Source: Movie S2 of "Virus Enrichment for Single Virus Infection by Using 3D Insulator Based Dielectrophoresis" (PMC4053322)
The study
The authors build a microfluidic chip in which influenza virus (A PR/8) is collected by dielectrophoresis at a constricted channel. Single particles are then moved with optical tweezers (1064 nm laser, 100x objective, transport at 10 µm/s) to a chamber of cultured human H292 lung mucoepidermoid carcinoma cells.

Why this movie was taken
It covers the delivery step. A virus particle is manipulated towards three H292 cells; on-screen text such as "1st attachment" marks stages. Cells are seen in grey transmitted light. Green is SYTO 21, which stains the viral ribonucleoprotein; the virus is about 100 nm across. The movie ends with a differently coloured still that the caption does not explain. From the text it is probably cells fixed 4 h after attachment: blue, DAPI (nuclei); red, Cy3 immunostaining for the influenza PB1 subunit. No clock or scale bar is visible in the first and last frames, and the frame interval is not stated.

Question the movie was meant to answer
Where does the manipulated virus go relative to the chosen cells, and what does the later staining show in the cells?

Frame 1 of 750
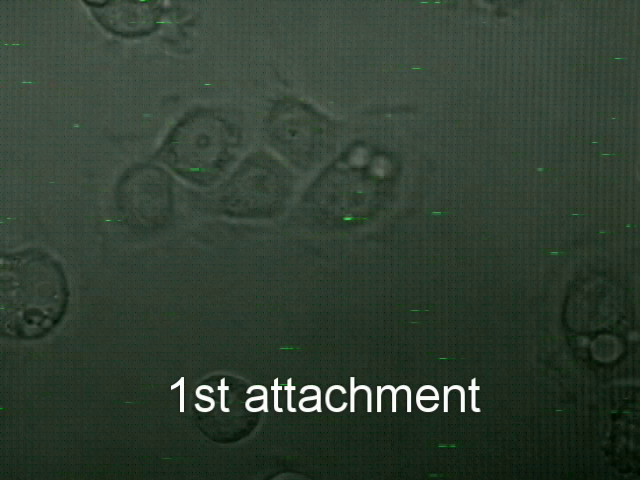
The system is a small group of living H292 lung epithelial cells about to receive influenza A PR/8 one particle at a time. From other work, viral haemagglutinin binds sialic acids on the cell surface and the particle is endocytosed. Acidification of the endosome then drives membrane fusion, and the released ribonucleoproteins enter the nucleus, where the viral polymerase, including PB1, transcribes the genome. One virion brings in very little PB1, so strong staining hours later would mainly report newly made protein. By placing a particle with tweezers, the experiment removes chance diffusion and asks whether contact with a chosen cell leads to infection of that cell.

At the start, five cells form a loose island, pressed together along shared borders. Several show a nucleus-like centre, two with a distinct dark spot that is probably a nucleolus. One carries two round, refractile bodies at its edge, either blebs or vacuoles, and some cells outside the island are rounded with similar inclusions, so health or adhesion probably varies. The caption announces the first attachment, but one frame cannot identify a trapped virion: the strongest SYTO 21 streak lies over the cell with the refractile bodies, yet similar streaks lie over other cells and empty medium, and most are probably detector noise. Neither binding nor infection is yet shown.

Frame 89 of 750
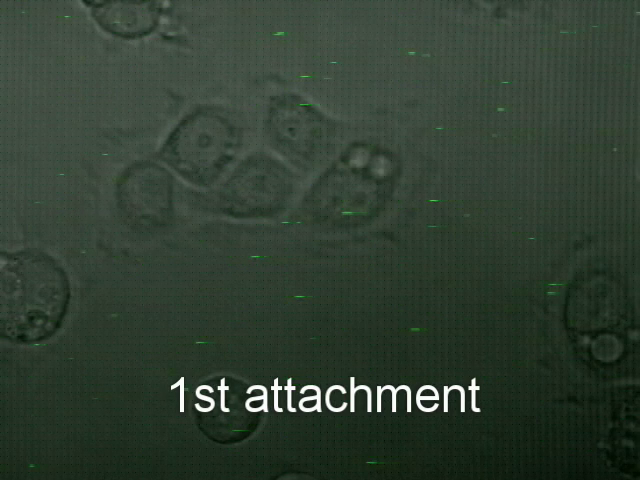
The first virion is probably already at its target: the island cell carrying the two refractile bodies. A SYTO 21 signal keeps returning near that cell's lower margin, clear in roughly six of every ten frames and faint or absent in the others, while the other flecks scatter without repeating.

The signal stays in nearly the same place, with at most a slight shift inward, so no approach is visible here. Staying put fits haemagglutinin holding the particle on surface sialic acids, but a virion still held in the laser trap would look the same while the cells are stationary, and a fixed autofluorescent granule is also possible. The flicker probably reflects a very dim source near the detection limit.

The cells keep their shapes and contacts, so they show no visible reaction to the laser or the particle. Uptake cannot be judged from this view.

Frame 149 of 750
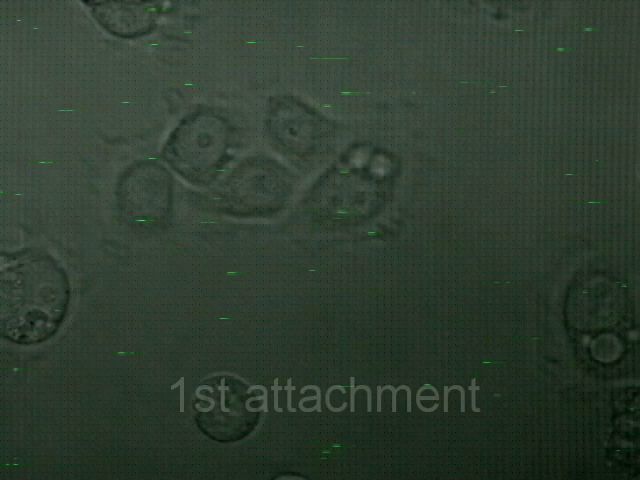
The virion appears to remain held at the cell with the two refractile bodies. The SYTO 21 signal is almost continuous over the lower part of this cell body, just below its nucleolus-like spots, until about frame 119. It then becomes dimmer and more intermittent, vanishing several times and returning close to the same place. Other flecks still scatter without repeating, which strengthens the case for a real local source here. Its small shifts are no larger than its flicker, so they show neither travel along the surface nor transport inward. The later dimming could be bleaching or a small change in height, and is not evidence of uptake.

The caption now fades, which suggests the authors consider the first delivery finished. If the trap has been released, a particle that stays put would favour haemagglutinin binding many sialic acids at once, each bond weak but together hard to break. The release itself is not visible, however, and a fixed autofluorescent granule remains possible.

Lying over the cell in this projection does not mean being inside it. The island's outlines and contacts are unchanged, so attachment, if achieved, brings no visible early response.

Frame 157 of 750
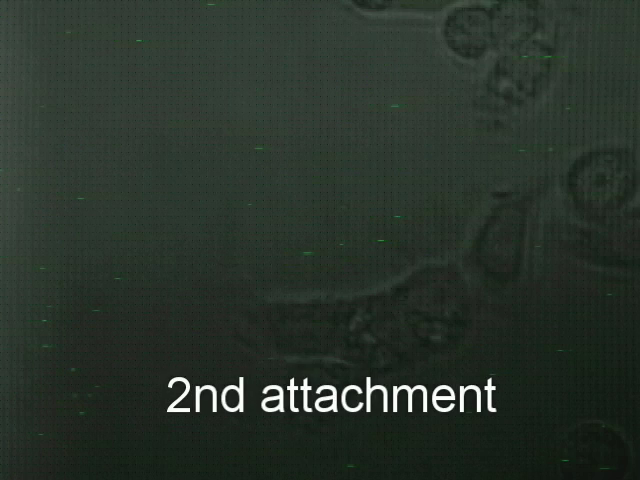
The experiment has moved to a second delivery, and the first target is out of view, so its virion cannot be followed in these frames. After a brief hold, all the cells shift together with their spacing unchanged, far too coordinated for crawling. The chamber is probably being moved past a stationary laser trap, bringing a target within reach.

The shift brings fully into view a long, spread body, probably two or more joined cells, with refractile granules clustered inside (perhaps vesicles or vacuoles) and a tapered neighbour beside it. Nearby, three rounded cells cling together. A cell with a central nucleolus-like spot, similar to one in the first target's island, is just entering, so this may be a neighbouring part of the same culture. Such differences in spreading may change how much sialic acid-bearing membrane a particle can meet, but nothing here shows which cell is the target.

A trapped virion should stay at the trap while cells slide past it, whereas a bound one should travel with its cell. No SYTO 21 fleck clearly does either, so the caption announces an attachment that is not yet visible.

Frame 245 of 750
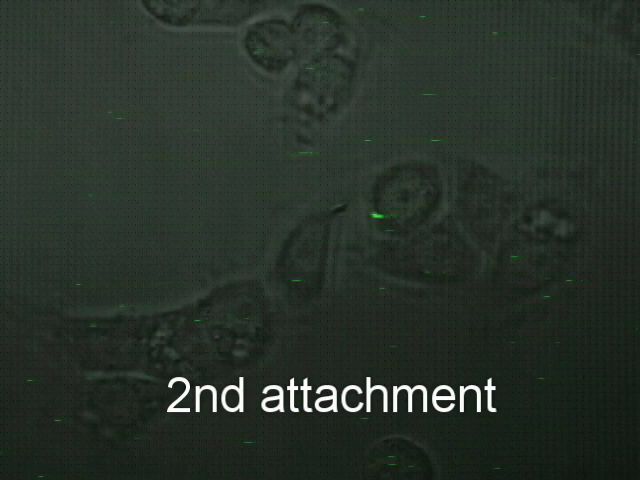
The second virion has probably reached the nucleolus-bearing island cell. From about frame 233 a SYTO 21 signal returns repeatedly at this cell's margin, facing the tapered neighbour, and it is the brightest in view by the end. Its approach is not shown, and the cells have been at rest since about frame 177, so binding by haemagglutinin cannot yet be told from trapping.

The tapered cell's dark tip behaves as if caught by the laser. As the chamber moves (frames 169–177), the tip stays almost fixed, close to where the first signal sat in view, while all the cell bodies travel on. It is thus drawn out toward the island. A flexible protrusion pulled by the trap is likely, although a refractile fragment stuck to the tip would also be caught.

The focus then drops toward the substrate and largely returns. The ragged, fine-edged margins seen meanwhile are probably thin adhesive membrane, and the refractile bodies appear as two round, vacuole-like outlines; these are not cell responses.

The neighbours' arrangement matches the first target's, so this is very probably the same island. A weaker SYTO 21 signal recurs below the refractile bodies near the first delivery site, as a virion bound there would do; a granule is also possible.

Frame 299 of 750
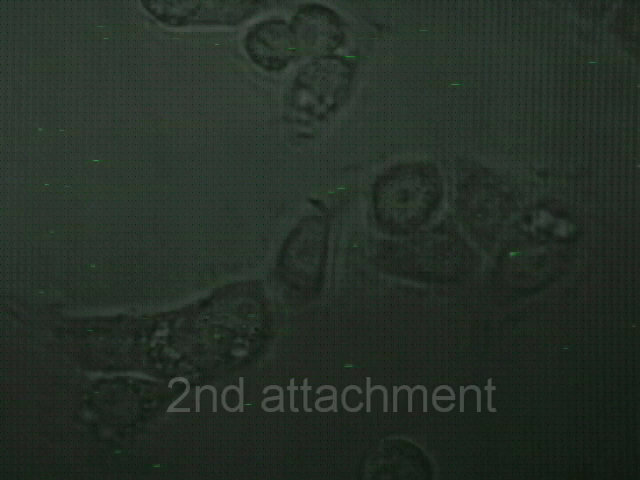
The second virion leaves the nucleolus-bearing cell, so firm attachment there is not supported. The SYTO 21 signal flickers at that cell's margin until about frame 261. It then crosses the gap toward the tapered cell over some 20 frames, by roughly a third of the island cell's width, and is lost after about frame 285, while every cell body holds still. The caption fades without showing where the particle ends.

The tapered cell's dark tip swings back over the same frames, in the same direction and by a similar distance, to about the posture it had before it was drawn out. That is how an elastic protrusion should recoil when the laser lets go, and it makes slow active retraction less likely. Because particle and tip move together, they may share a thin membrane strand or both be responding to the trap or a flow. A particle held by many haemagglutinin–sialic acid bonds on the island cell itself should have stayed.

The fleck below the refractile bodies keeps recurring at one spot and is bright again at the end, near the first delivery site. If this is the first virion, it stayed with its cell through the field shift, which favours binding over trapping. A granule would do the same.

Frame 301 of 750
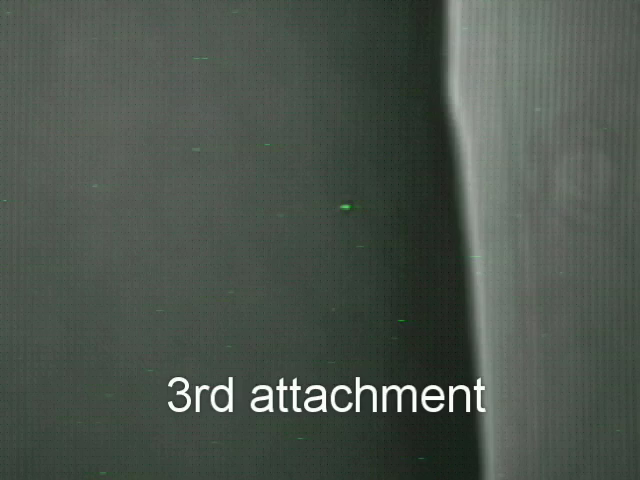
The third delivery begins upstream of the cells: a virus particle, probably held in the laser trap, is in open medium beside what is probably a wall of the microchannel. The scene cuts here, so the second particle's final contact is never shown.

This is the clearest viral candidate so far. Its SYTO 21 signal is brighter and more compact than the scattered flecks and stays in place over the two frames available, which are too few to show transport. With no cell nearby, cellular autofluorescence cannot explain it. The dye reports nucleic acid, so it fits packaged ribonucleoprotein but says nothing about infectivity.

A small dark body seems to accompany the signal in transmitted light. A 100 nm virion should give very little contrast there, so this could be a small virus aggregate or debris carrying dye, though an overlay effect is possible. If it is an aggregate, the target cell would receive several genomes rather than one.

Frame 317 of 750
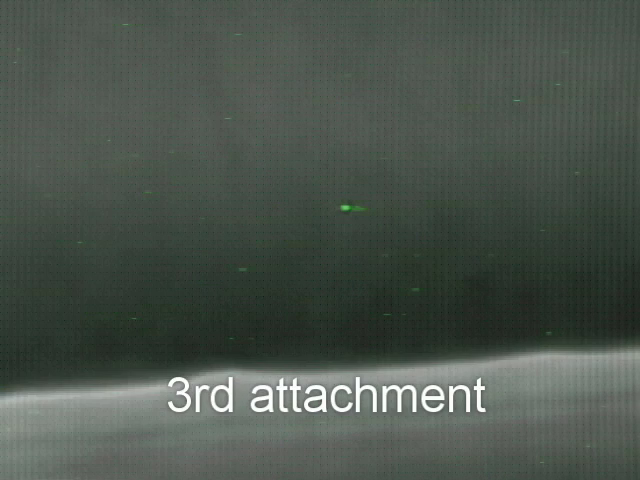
The laser trap is carrying the third virus particle around a corner of the channel wall, probably out of a passage and toward the cell chamber. The SYTO 21 signal and its dark body stay put while the wall sweeps past, turns its rounded corner and becomes a long edge beside the particle. Relative to the chip, then, the particle travels along one face and on along the next, always clear of the wall.

A free 100 nm virion would diffuse away or follow any flow, so this supports active trapping. At the reported 10 µm/s, drag on one virion would be only about 0.01 pN, easily resisted by a working trap. A laser reflection or blemish in the optics would also stay fixed, and only release could exclude that.

The signal gains a short tail by the end, perhaps detector lag or a second particle, so whether one virion is being carried remains open. No cell is in reach, so binding has not begun.

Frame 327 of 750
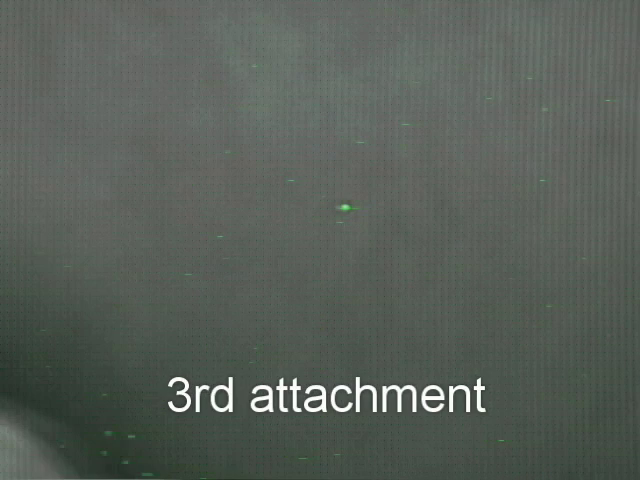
The trap carries the third virus particle past the far end of the wall and into open medium, probably the mouth of the cell chamber. The wall slides by steadily, rounds off at a second corner and almost leaves view, while the SYTO 21 signal and its dark body keep their place. The particle therefore moves along the wall and then away from it. Because the signal persists as the wall recedes, a reflection from the wall is unlikely, although a fixed blemish or laser spot is not excluded.

The tail I noted earlier does not last: the signal is compact again within a few frames, and short side streaks come and go. That weakens the case for a second particle, but one virion and a tight aggregate still look alike.

Several SYTO 21 flecks gather near the retreating corner, perhaps other virus near the wall, but they cannot be matched from frame to frame. With no cell in reach, haemagglutinin has no cell surface to bind.

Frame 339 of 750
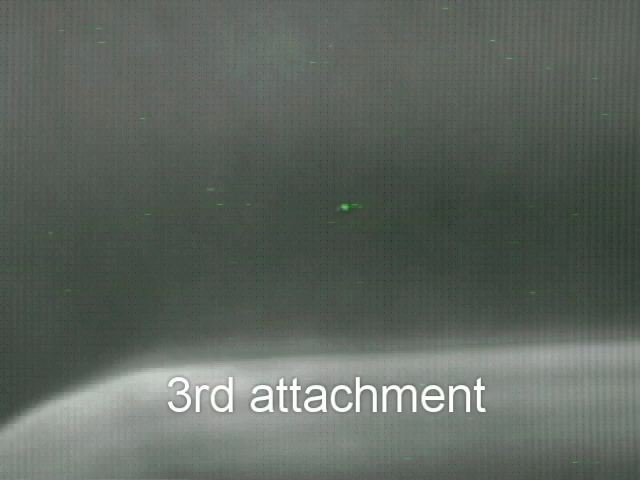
The trap carries the third virus particle across an opening and alongside a second wall, still short of any cell. The first wall leaves view, only open medium surrounds the particle for a while, and then another rounded corner sweeps in ahead and becomes a long edge beside it. My earlier reading of a chamber mouth is therefore uncertain: this may be a gap between two channel structures, with the cell chamber farther on.

The wall's motion slows markedly at the end, probably as the operator eases the stage to steer. The SYTO 21 signal keeps its place through both the fast and slow phases, as expected if the trap holds firmly against changing drag, though a fixed laser spot would do the same. Its brief dimming and side streak look like flicker, not loss of the particle or of dye. Attachment cannot yet be tested.

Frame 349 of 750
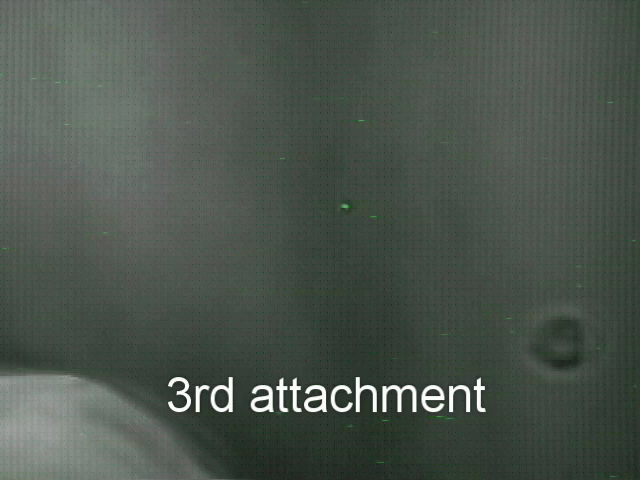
The trap carries the third virus particle past the end of the second wall and into open medium, where the first well-defined, possibly cellular body of this delivery comes into reach. The wall quickly rounds off beneath the particle and then slows, supporting my revised reading of separate channel structures with a gap between them.

On the way, the particle passes a blurred round body beside the wall without visible contact. That body sweeps by at the wall's pace, so it is probably settled or stuck, at another depth. A second, sharper body then enters, dark-rimmed with a paler centre, and also moves with the wall. It could be a rounded, poorly spread H292 cell, but no nucleus is evident, and a cell fragment or debris is possible.

The SYTO 21 signal and its dark companion keep their place throughout, so the trap has probably not lost the particle. A clear gap still separates it from the sharper body, leaving haemagglutinin binding untested.

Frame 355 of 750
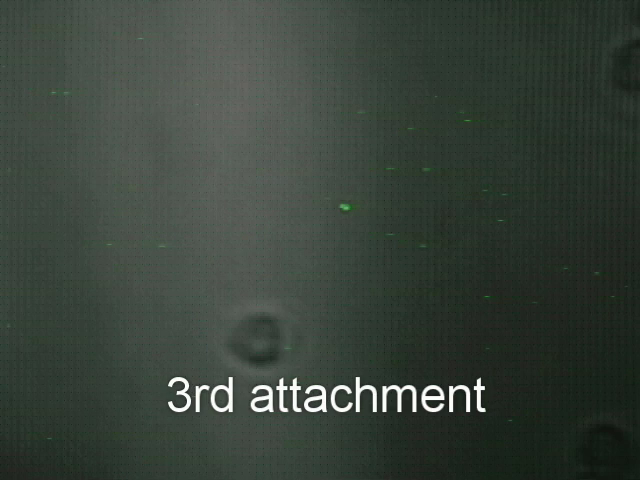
The trap carries the third virus particle past the cell-like body without contact, so that body was probably never the target, and my earlier "comes into reach" overstated its role. The wall leaves view as the body slides by in uneven steps, staying about two of its own widths from the particle. Haemagglutinin must touch sialic acids within nanometres, so this gap allows no binding.

The body keeps its dark rim and pale centre without visibly turning, as expected if it is settled on the chip, perhaps as a poorly spread H292 cell. Two more dark, rounded bodies now enter ahead, so the particle may be nearing the seeded cells, although none shows a nucleus and debris remains possible.

The SYTO 21 signal almost vanishes once while the dark companion stays, then returns brighter in the same place. That fits detector flicker around a particle still held, rather than its loss, but a fixed optical blemish could also explain the unmoving dark spot.

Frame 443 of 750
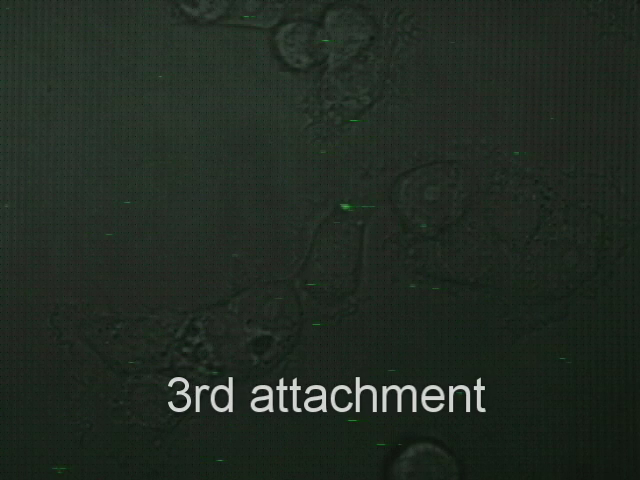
The trap has delivered the third virus particle into the H292 culture, to the free tip of the tapered cell. Rounded and paired cells sweep past first, showing that the particle has reached the seeded area. The clinging rounded cells, the nucleolus-bearing island and the granular spread body then come into view, so this is very probably the second delivery's field and all three targets may be neighbours.

Sideways motion stops about midway, and the focus then drops toward the substrate. The tapered cell seems to lengthen toward the particle and join the spread body, and fringed margins appear around several cells. These are probably thin adhesive edges, including filopodia or retraction fibres, coming into focus rather than growing. If trap and imaging share the objective, the particle was lowered onto this edge.

The SYTO 21 signal now overlaps the tip, making contact plausible. It still holds the trap's position, however, so haemagglutinin binding remains untested even as the caption begins to fade.

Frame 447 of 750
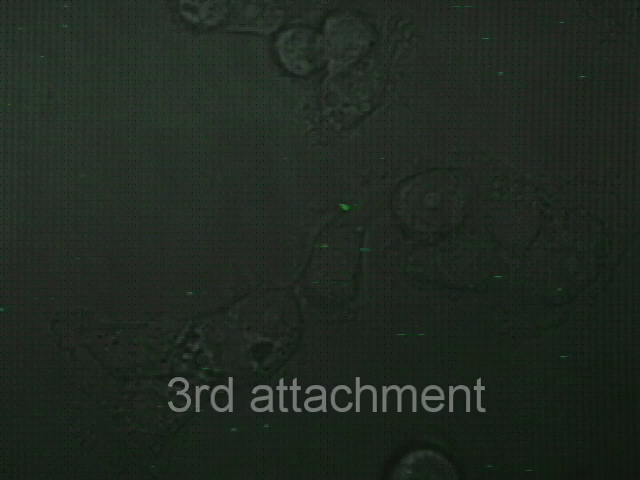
The third virus particle is probably still held by the trap rather than firmly bound to the tapered cell. The tapered cell, its knob-like free corner, the nucleolus-bearing island and the rounded pair all shift slightly together, as expected when the chamber is moved, while the SYTO 21 signal keeps its place. Relative to the tapered cell, the particle has therefore moved a little outward, to the very end of the tip or just beyond it. My earlier reading of an overlap with the tip now looks less secure.

A particle fixed by many haemagglutinin–sialic acid bonds should have travelled with the cell. The displacement is only about the signal's own width, however, so a soft tip or thin membrane tether could stretch this far without breaking contact, and a fixed laser spot would also stay put.

The fading caption thus marks the intended delivery more clearly than proven attachment. The tapered cell shows no visible response.

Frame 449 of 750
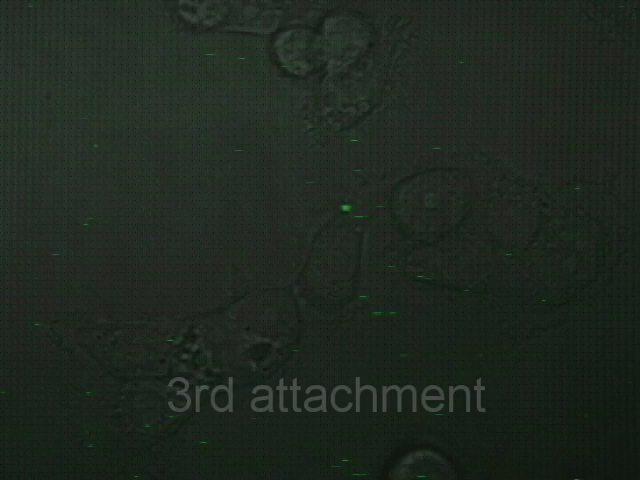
The third virus particle stays at the free tip of the tapered cell, and the system does not visibly change. The slight drift of the cells has stopped: the nucleolus-bearing island, the rounded pair and the tapered cell's knob-like corner all keep their places. With the cells and the trap both at rest, a particle bound by haemagglutinin and one still held by the laser would look the same, so this interval cannot decide between them.

The SYTO 21 signal lies just outside the tapered cell's visible outline, agreeing with my last reading rather than with the earlier overlap. A thin membrane edge too faint to see could still reach it. The signal loses its side streak and looks compact, which is probably detector flicker, not a change in the virus or loss of dye. The tapered cell shows no visible response, and the particle's position at its margin gives no sign of uptake.

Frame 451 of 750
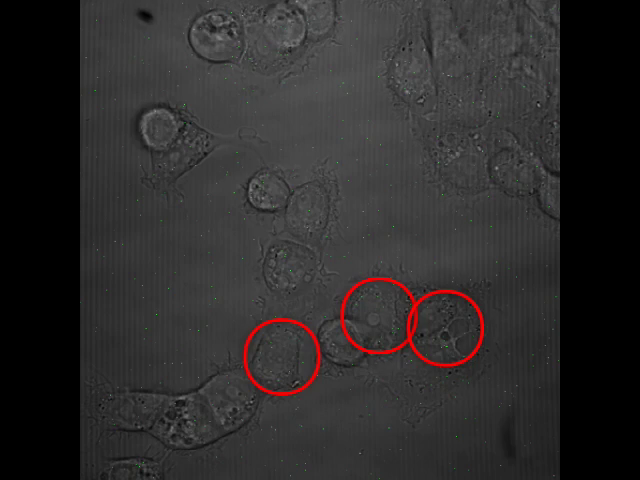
The movie now leaves delivery and shows a wider view of the culture, where three circled H292 cells are very probably the chosen targets. The granular spread body and the cluster of rounded cells identify the neighbourhood. One circle holds the tapered cell. The middle one holds the nucleolus-bearing island cell, at whose margin the second SYTO 21 signal lingered before moving off, and the last holds its partner, probably the first target. This supports a single field with neighbouring targets.

The cells appear rearranged: the tapered cell is more compact, a rounded cell lies between it and the middle target, probably the island's lower cell, and the rounded cluster lies closer. Migration or rounding over an unshown interval is likely, although focus also differs. In the last circle, two rounded compartments meet beside a small dark granule; they are probably this cell's two refractile bodies, now seen as vacuoles. A line to one side may be a border with a neighbour, so the circle could span parts of two cells.

No virion is identifiable, since SYTO 21 specks scatter over cells and medium alike. The circles assign targets but prove neither binding nor infection, and without PB1 staining these cells cannot be compared with their uncircled neighbours.

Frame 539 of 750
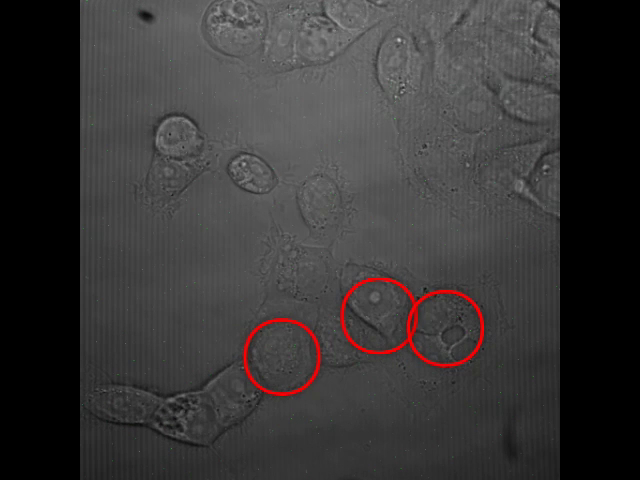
The culture is now followed over time. The H292 cells are alive and remodelling, probably during the incubation after delivery, though the interval is unstated. An uncircled rounded cell gradually pulls away from its neighbour, leaving a thin strand, probably a membrane tether, and becomes oval. The rounded cell between the targets and another above them flatten, consistent with actin-driven spreading and adhesion.

In the last target, the two vacuole-like compartments persist. One, already outlined at the start, becomes darker-rimmed and shifts toward the small dark granule, which stays a separate body beside it. Its size changes little, so this looks more like a vacuole moving or coming into focus than a new opening. A line beside the pair separates two nucleolus-like spots, so this circle probably covers parts of two cells. The middle target gains a sharp oblique edge on the side facing the flattening neighbour, probably their shared border.

Because uncircled cells change too, these movements cannot be attributed to infection. The SYTO 21 specks drop at once after the first frames of this view and then stay at a low level over cells and medium alike, so they report neither viral uptake nor uncoating; changed detection or noise is likelier.

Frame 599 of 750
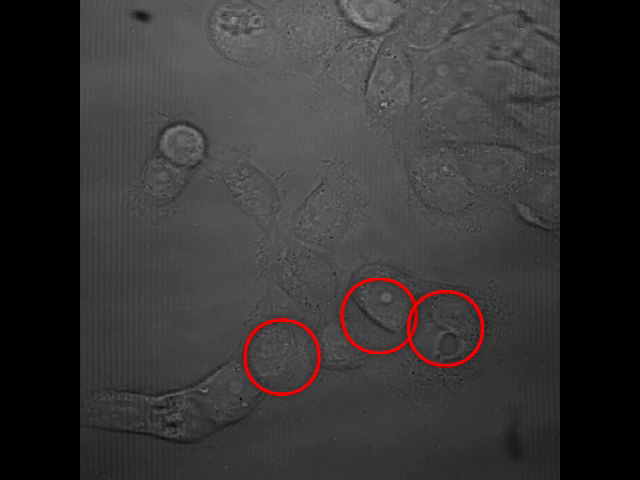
The H292 culture keeps spreading and knitting together. The uncircled cell that had pulled free and become oval flattens in stages, losing its bright refractile rim, and extends a narrow process toward the cells beside the targets. Its spreading neighbour becomes angular, with spiky margins. This fits actin-driven protrusion with new adhesions. One rounded cell stays round on its flat partner; poor adhesion or mitotic rounding could explain that.

In the last target, the dark-rimmed compartment keeps roughly its size as it changes from oblique to rounded to slightly upright. The second compartment slips from beside it to beyond it, partly out of the circle, and the dark granule stays at their side. Two smooth-walled bodies that move past each other without merging fit vacuoles better than a gap between cells. The middle target keeps its oblique edge while its nucleolus-like spot shifts slightly within the fixed circle, so the circles mark places rather than tracking cells.

The targets show no obvious cell death or detachment, but early influenza replication need not change cell shape, so infection remains untested.

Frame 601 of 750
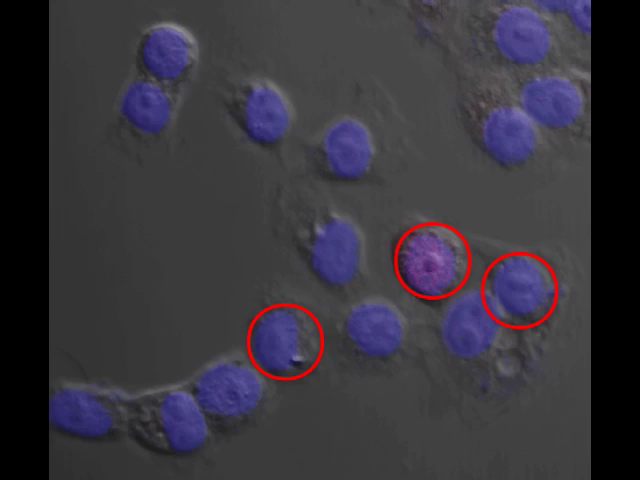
The middle target, the nucleolus-bearing island cell, is very probably infected: its DAPI-stained nucleus alone carries strong, granular PB1 immunostaining, about six times the signal of a typical nucleus here. From other work, PB1 is made in the cytoplasm and imported with PA into the nucleus, where influenza transcribes and replicates its genome. Signal this strong fits newly made polymerase, so the viral genome was probably delivered and expressed. The less stained spot at the centre is probably the nucleolus.

The other two targets show no PB1 above their neighbours. Their particles may have detached, been incomplete, or lagged. In H292 cells, tweezed virus bound G1 cells but not S/G2/M cells [PMC3715512], so the target's cell-cycle stage is another possible cause. Of about eighteen nuclei, the only positive one is a target, which supports delivery-caused infection, but chance would allow that about one time in six, and the second particle was last seen moving off this cell. Faint cytoplasmic staining in distant uncircled cells is probably background.

The movie cuts from live to probably fixed cells. An uncircled nucleus lies beyond the middle target's oblique edge, so that edge was probably their border. Another lies beside the last target, with the vacuole-like outlines next to both, so which of the two cells owns them is unclear.

